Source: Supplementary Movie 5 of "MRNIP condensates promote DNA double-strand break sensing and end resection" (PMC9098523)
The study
The authors ask whether MRNIP, a protein that interacts with the MRE11/RAD50/NBS1 DNA-break sensor complex, undergoes phase separation, and whether this matters for DNA double-strand break repair. They use cultured human cells, purified proteins, mouse xenografts and patient tissue.

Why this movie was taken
It is part of the test-tube characterisation of the protein; there are no cells in the field. Recombinant human MRNIP-GFP, made in E. coli, was diluted to 10 µM in 20 mM Tris-HCl, pH 7.4, with 150 mM NaCl, and the solution was viewed by confocal microscopy. It is the same solution as in Supplementary Movie 4. Green is GFP fluorescence, so it reports where MRNIP-GFP is; the green bodies are what the paper calls MRNIP-GFP droplets. Single panel, with a printed clock in seconds running from 0 to 32 s. No scale bar is visible and the frame interval is not stated.

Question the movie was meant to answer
How do MRNIP-GFP droplets in solution behave over time, including when they lie close to one another?

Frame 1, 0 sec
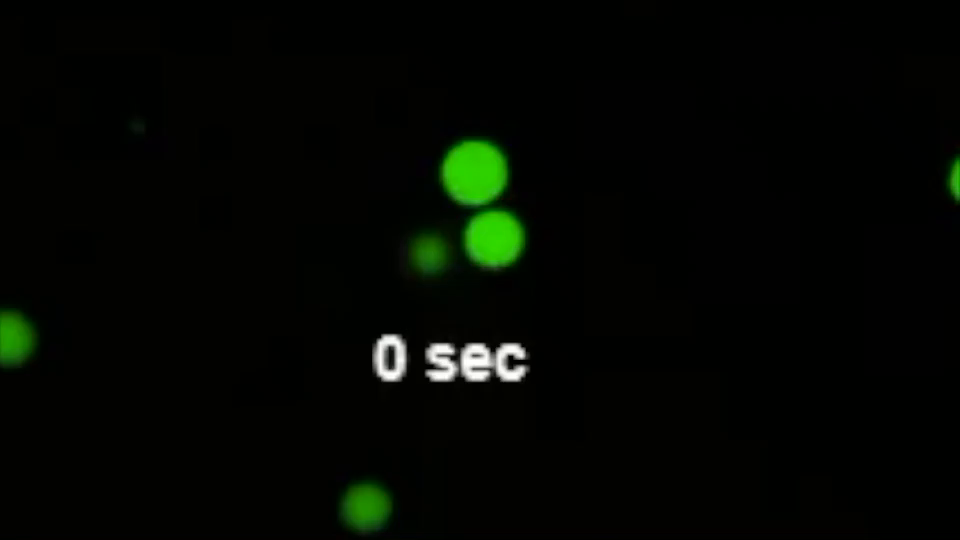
MRNIP-GFP has separated here into a protein-rich phase and a dilute phase: nearly all the visible GFP signal sits in round bodies, and the buffer between them is almost dark. The system is only purified protein, salt and water, so no cell, DNA or MRE11/RAD50/NBS1 partner is needed to hold these bodies together. In other condensing proteins, many weak, reversible contacts, often through disordered segments, draw molecules out of solution once they pass a saturation concentration. MRNIP probably does the same at 10 µM and near-physiological salt, although a single frame cannot show the contacts or rule out some contribution from the tag.

The circular outlines suggest that surface tension is minimising each body's area, as in a liquid, but a droplet that has since hardened could keep the same shape. Contact is the better test: liquid droplets should merge and round up, whereas gels or solids would stick without relaxing.

At the start, two similar-sized droplets lie almost touching, each still round with a thin dark gap between them, so they have not fused. A smaller, dimmer, blurred droplet beside them probably lies at another depth, so its closeness may be only apparent, and its dimness need not mean less concentrated protein.

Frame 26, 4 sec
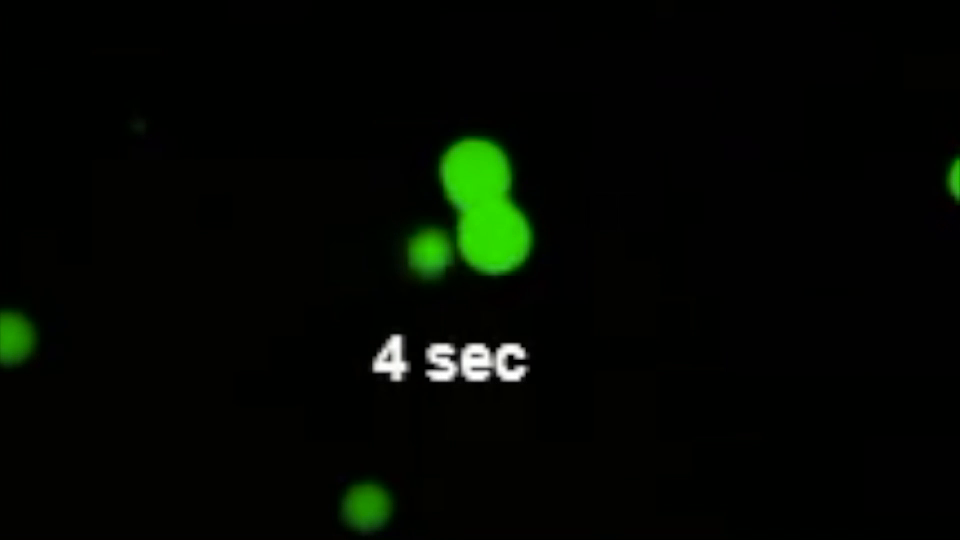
The two neighbouring MRNIP-GFP droplets appear to have begun fusing: the dark gap between them closes between about 2 and 3 s, and by 4 s a bright, notched neck joins them. If this is a true bridge, surface tension is probably pulling protein into the neck to reduce the surface shared with the buffer, while viscosity slows the flow. The pair has not yet rounded up, so gel-like sticking is not excluded.

The lower droplet's cross-section widens steadily before the join and the upper one's slightly, with their centres nearly fixed, while the blurred companion brightens and sharpens. Droplets farther away barely change, which argues against a whole-field focus shift. Near-doubling of the lower droplet's volume in 4 s from dilute protein seems unlikely; local movement through the optical section is more plausible, and could exaggerate the overlap. The companion remains separate in this plane, and its brightening supports the earlier depth explanation.

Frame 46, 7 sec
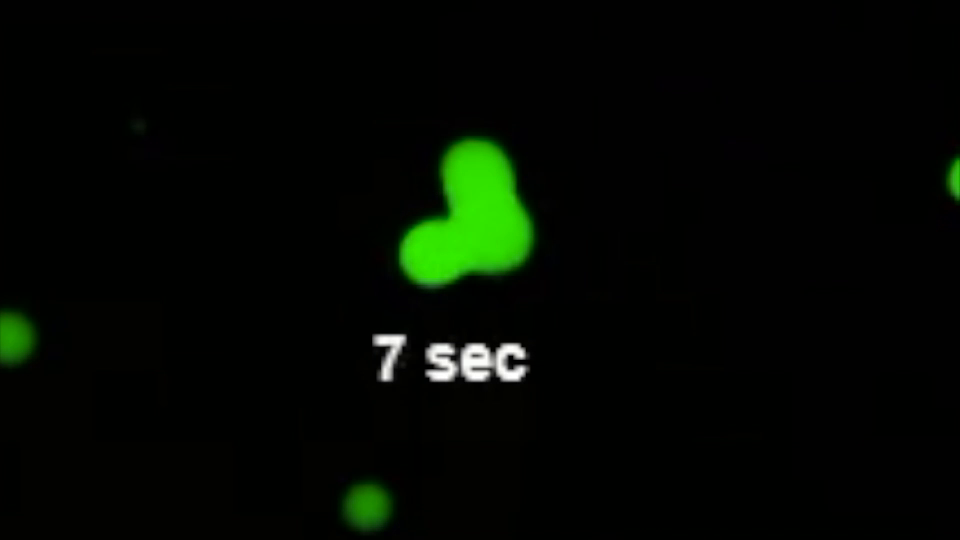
The MRNIP-GFP droplets are now fusing as a liquid would, strengthening the case for a true bridge in the first pair. Their sharp notch fills into a broad, smooth waist by about 5 s, and the lobes lose their circular outlines, which simple overlap of rigid spheres would not produce. Surface tension is probably driving protein into the concave necks. The third droplet brightens and widens, touches the lower lobe at about 6 s and is broadly joined within roughly a second, making a bent, three-lobed body.

That companion now matches its neighbours in brightness, so its earlier dimness was most likely depth. Distant droplets stay the same, again favouring local movement into the section, though what moves it is unclear.

The outer ends have barely drawn inward, so rounding lags behind neck filling. Viscosity, or possibly adhesion to the glass, could hold them. With one label, mixing of contents cannot be seen.

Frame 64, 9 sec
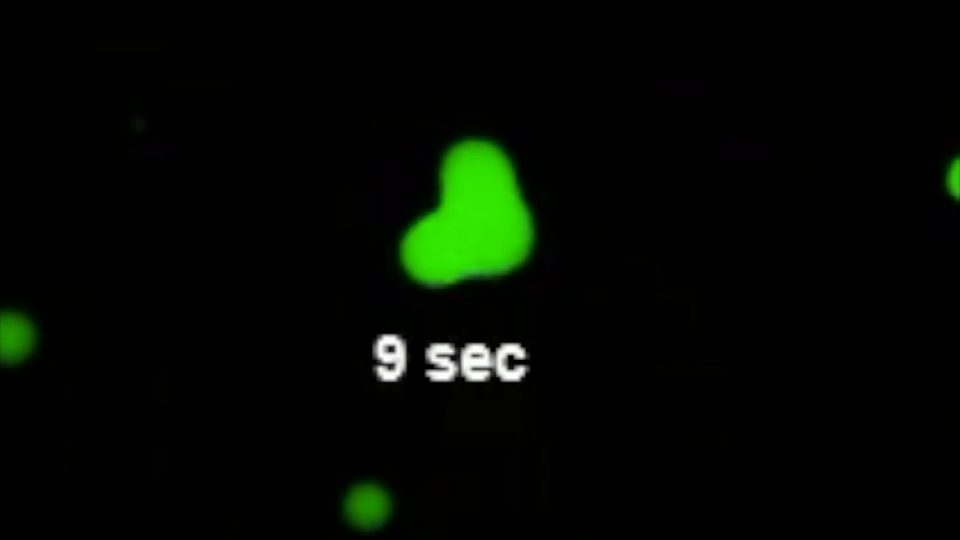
The three joined MRNIP-GFP droplets are relaxing into one body, fastest where the surface is most concave. The inner corner between the upper lobe and the late-joining droplet fills from a sharp notch to a shallow, rounded angle, the underside hollow becomes shallower, and the waist on the outer flank nearly straightens. Surface tension would do this, lowering pressure under concave surfaces so that protein flows in from convex regions. The late-joining droplet has now lost its circular outline and slopes into its neighbours, which supports real fusion over optical overlap.

The outer ends still hardly retract, so the cross-section gains area. The filling protein therefore probably comes from parts of the lobes above or below this plane, or the body is still shifting into the section; glass adhesion remains possible. Distant, isolated droplets keep their size and brightness, so growth from the dilute phase is an unlikely source. The change is slower than the initial joining, as expected for a viscous liquid whose curvature differences are shrinking.

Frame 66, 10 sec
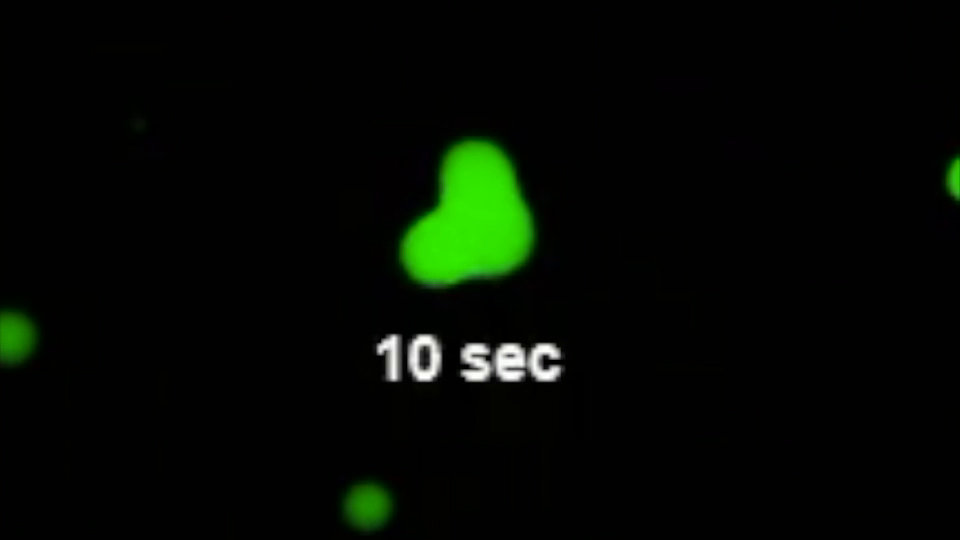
The merged MRNIP-GFP body keeps three recognisable lobes, the rounded inner corner and the shallow underside hollow, because only about a third of a second separates this view from the last although the clock ticks over to 10 s. The inner corner fills by a sliver, about as fast per second as over the preceding 2 s, so flow has not stalled. Joining took about a second, whereas smoothing has already gone on for about 3 s and is unfinished, so rounding of the whole body is clearly the slower step. That fits a viscous liquid, because once the sharp necks have filled, the remaining gentle curvature gives surface tension less pressure difference to drive flow. Adhesion to the glass or partial gelling could also slow it, and so short an interval cannot separate these; continued rounding later would favour the liquid.

No internal seam marks the old droplet borders, as expected if the protein is continuous, but the GFP signal looks close to saturation and could hide one. The isolated droplets also stay the same, so there is no sign of growth or dissolution on this timescale.

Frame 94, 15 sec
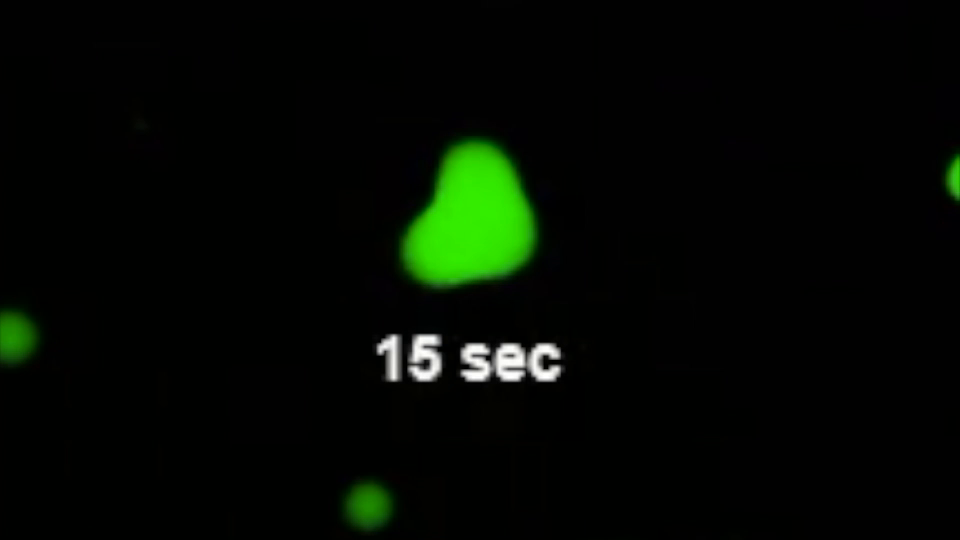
The merged MRNIP-GFP body keeps relaxing. Over these 5 s, protein gradually fills the inner corner between the upper lobe and the late-joining droplet, turning it into a gentle slope, and the underside hollow flattens. The three lobes are becoming corners of one rounded triangle. A gel that had set after joining should have kept its bent shape, so this favours a viscous liquid still driven by surface tension, although a slowly yielding, partly gelled material could look similar.

The upper and late-joining tips draw in only slightly, shortening the body's long axis by about 3%, while its short axis lengthens by a similar amount and the right flank bulges slightly. The section therefore still gains about 3% in area by filling concavities, with protein probably supplied from above or below this plane. Contact with the glass could be holding the tips, but weak curvature differences in a viscous fluid might also leave them slow to retract. The two soft, isolated droplets fade by a few percent without growing, so they give no sign that the dilute phase is feeding droplets.

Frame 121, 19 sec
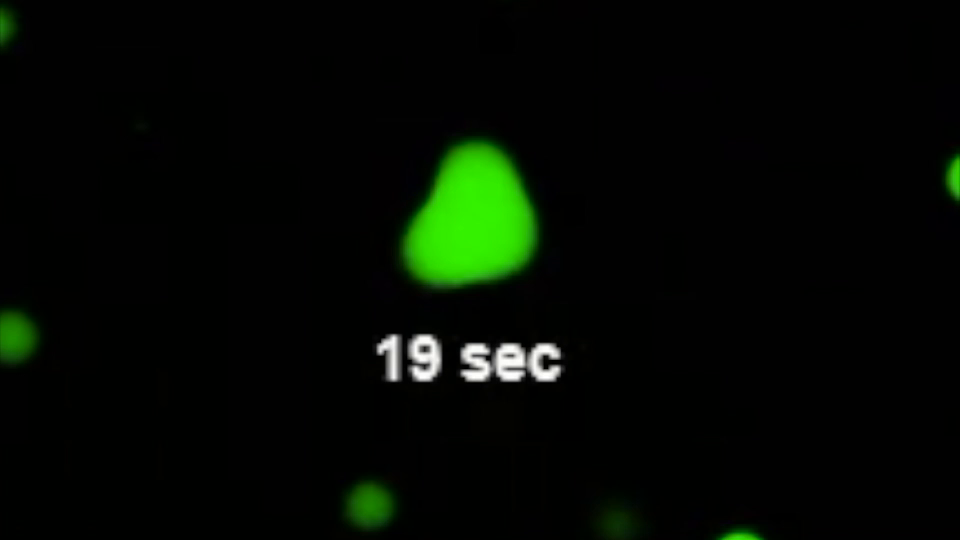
The merged MRNIP-GFP body keeps rounding as a slow, viscous liquid would, with flow still concentrated where its surface curves inward. Protein fills the corner between the upper lobe and the late-joining droplet until that side is only faintly concave, and the underside is now almost straight. The change is gradual across the 4 s and smaller than the early neck filling, as expected when surface tension has less curvature to act on. The outer tips retract very little, the long axis shortening by only 1–2%, so contact with the glass remains a plausible restraint.

Other droplets now arrive: a bright one edges in from the lower border from about 16 s, a dim one appears at the same border nearer the merged body, and another enters at the upper left by 19 s. Entry at the borders points to drift or settling rather than new condensation. Because the older isolated droplets hardly move meanwhile, they have probably settled on the glass, as droplets do in the companion movie of this solution, while mobile droplets could supply further encounters. Those two older droplets also fade by roughly 5%.

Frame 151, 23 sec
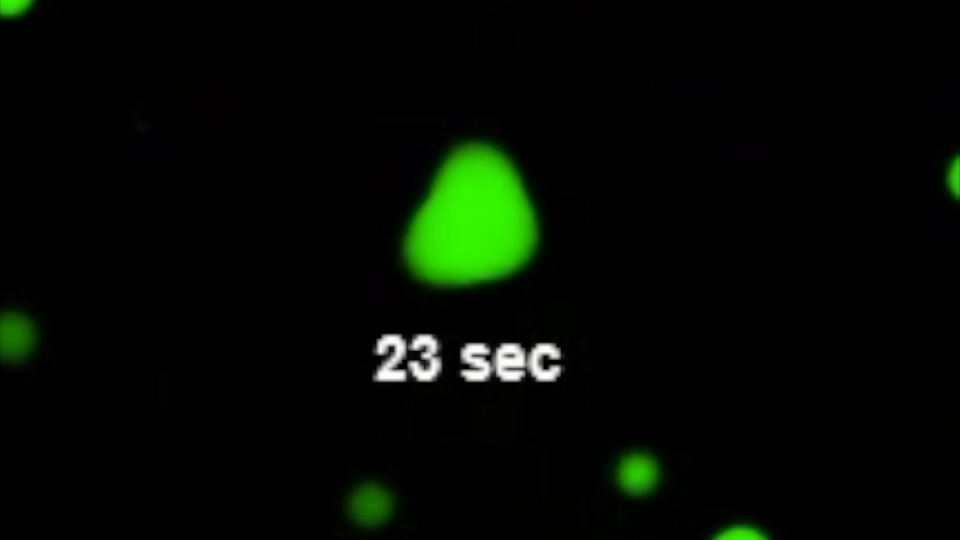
The merged MRNIP-GFP body continues its slow relaxation, and its corners now begin to draw in. The last faint hollow between the upper lobe and the late-joining droplet is almost straight, while the underside changes little. The upper and late-joining corners retract, so the long axis shortens by about 3% while the width is unchanged, and the section, which had been growing, shrinks by about 2%. With most concavities gone, surface tension must draw protein out of the convex corners, so this retraction argues against a body fully set or firmly pinned, although softening of its edge in this section may exaggerate it. Slow viscous flow, with drag from the glass, fits.

The small dim droplet near the lower border becomes much brighter, mostly after about 21 s, but stays soft-edged as it wanders toward the merged body. Its jittery path and little-changed width suggest a mobile droplet diffusing or settling into the optical section, rather than one concentrating more protein. It remains well separated, so no new fusion has occurred.

The droplet at the lower border has nearly stopped, perhaps on the glass. Two older isolated droplets dim by about a tenth without clearly shrinking, so bleaching, a small depth change or flattening on the glass is likelier than dissolution.

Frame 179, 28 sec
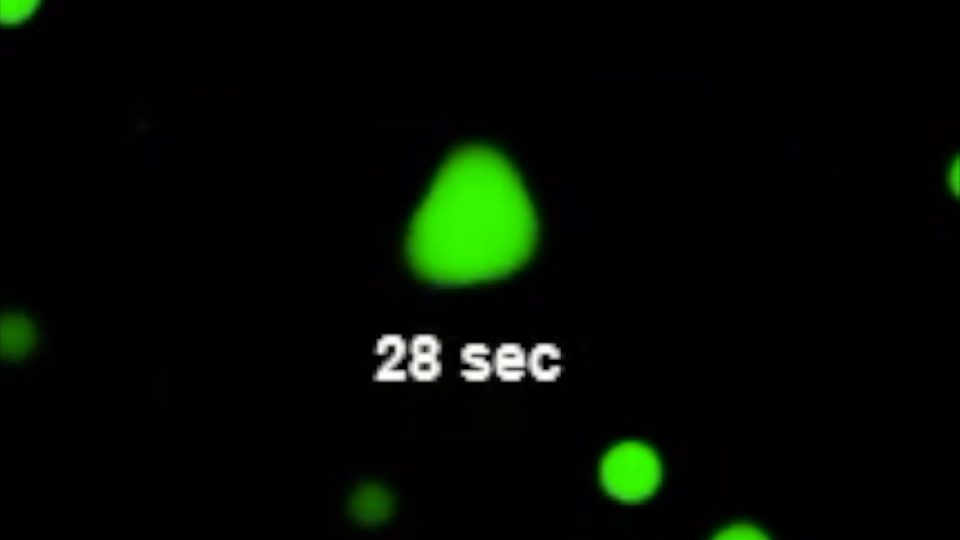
The wandering MRNIP-GFP droplet near the lower border probably settles onto the glass. It stays small until about 25 s, then brightens and widens quickly until about 27 s, and goes on widening more slowly. Its sideways jitter nearly stops as it widens, as expected if its broadest part sinks into the section and it lands; droplets in the companion movie of this solution do the same. The widening would need roughly three times the volume if it were real growth. No partner joins it in this plane, so condensation is unlikely, though fusion out of plane cannot be excluded.

The merged body keeps rounding slowly: its outline stays a rounded triangle, but the upper and late-joining corners draw in and the long axis shortens by a further 2% or so with little change in width. Such creeping recovery fits a viscous droplet dragging on the glass, and partial stiffening could also slow it.

Two soft, isolated droplets dim further without clearly shrinking. The companion movie shows settled droplets softening and fading while fresh arrivals are bright, so flattening below the section is a likely cause; bleaching may add to it, and dissolution is less likely.

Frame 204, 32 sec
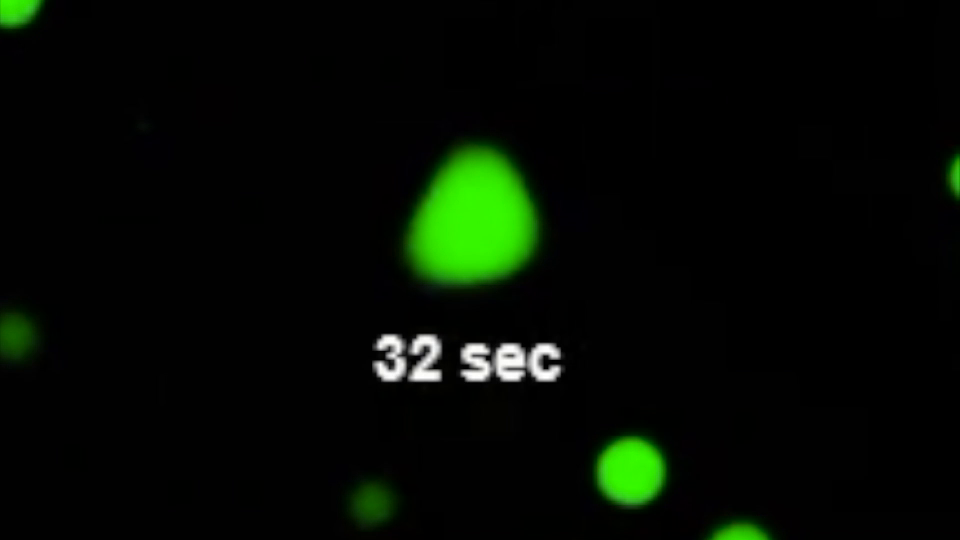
The recently arrived MRNIP-GFP droplet near the lower border is still settling, or perhaps starting to spread on the glass: it widens by roughly a tenth over these 4 s, steadily and in place, and its outline softens slightly. Real growth would need about a third more volume with no visible fusion, so condensation remains unlikely. In the companion movie, landed droplets likewise widen, then soften and fade over tens of seconds while new arrivals are sharp, which spreading explains better than a focus shift of the whole field. The soft, isolated droplets here dim by another tenth and may be further along the same course.

The merged body is still rounding: its long axis shortens by about 2% more as the upper and late-joining corners draw in. Over the movie, three droplets join within seconds and fill their concavities over about 20 s; between 7 and 32 s the ratio of length to width falls from about 1.4 to 1.16 without reaching a circle. A viscous liquid held back by the glass would behave this way, though partial stiffening is not excluded. Photobleaching recovery would test internal mobility, while non-stick glass would test adhesion.

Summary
Purified MRNIP-GFP separates into protein-rich droplets in a dilute buffer, probably through weak, reversible contacts between molecules, without cells, DNA or MRE11/RAD50/NBS1. At 0 s two droplets lie almost touching beside a dimmer one, probably at another depth. The gap between the pair closes at about 2–3 s, and by 5 s the neck is a broad, smooth waist. The third droplet comes into the section, touches at about 6 s and is broadly joined by 7 s.

The three-lobed body then relaxes slowly, as surface tension would drive a viscous liquid to do. Protein fills the inner corner and the underside hollow, leaving a rounded triangle by about 23 s. Its corners draw in too, mostly slowly: between 7 and 32 s the long axis shortens by roughly a tenth and the length-to-width ratio falls from about 1.4 to 1.16. It is still falling at the end, and the body never becomes a circle. Other droplets enter from about 16 s, and one settles in the section after 25 s and keeps widening. Isolated droplets stay separate, and two of them dim.

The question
The movie answers the question partly. MRNIP-GFP droplets that come into contact fuse: the separate bodies at 0 s form a continuous three-lobed body at 7 s, whose concavities fill by 15 and 23 s and whose long axis goes on shortening to 32 s. Overlap of rigid spheres, or sticking without flow, would not give that change, so the material can flow. Isolated droplets stay round and do not visibly fuse.

Full liquid relaxation is not shown, because the body is still a rounded triangle at 32 s. There is only one fusion cluster and one label, with no scale bar, depth information or GFP-only control, so internal mixing, viscosity and the tag's contribution remain unknown.

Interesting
Joining takes about a second, but elongation decays over roughly 12 s and is unfinished at 32 s. Other condensate droplets of 3 µm radius, held in optical traps, round up in about 0.03–1.8 s (PMC8514506), though size is unknown here. In the companion movie of the same solution, a joined chain of droplets also stays elongated for over a minute. MRNIP droplets could be very viscous, partly gelled or dragging on glass. I am confident of the delay but not its cause. Photobleaching recovery, optical-tweezer fusion and non-stick glass would separate these.

The merged body's section grows by about a tenth until about 20 s, then shrinks by several percent. By rough estimate it ends about half again above the equatorial area of a sphere holding the three visible droplets' volume. MRNIP is probably wetting and flattening on the glass, as adhesive condensates do on poorly passivated surfaces (PMC11145189), though protein could arrive from out of plane. I am moderately confident. Fast z-stacks would measure volume and contact angle.

Two isolated droplets lose about 40% of their peak signal over 32 s without clearly shrinking. In the companion movie, droplets land sharp and bright, then soften, broaden and fade in place while new arrivals are bright. That points to flattening below the section more than to focus drift; bleaching may add to it, and loss of protein is less likely. Focus-locked volumes at several laser doses would tell.

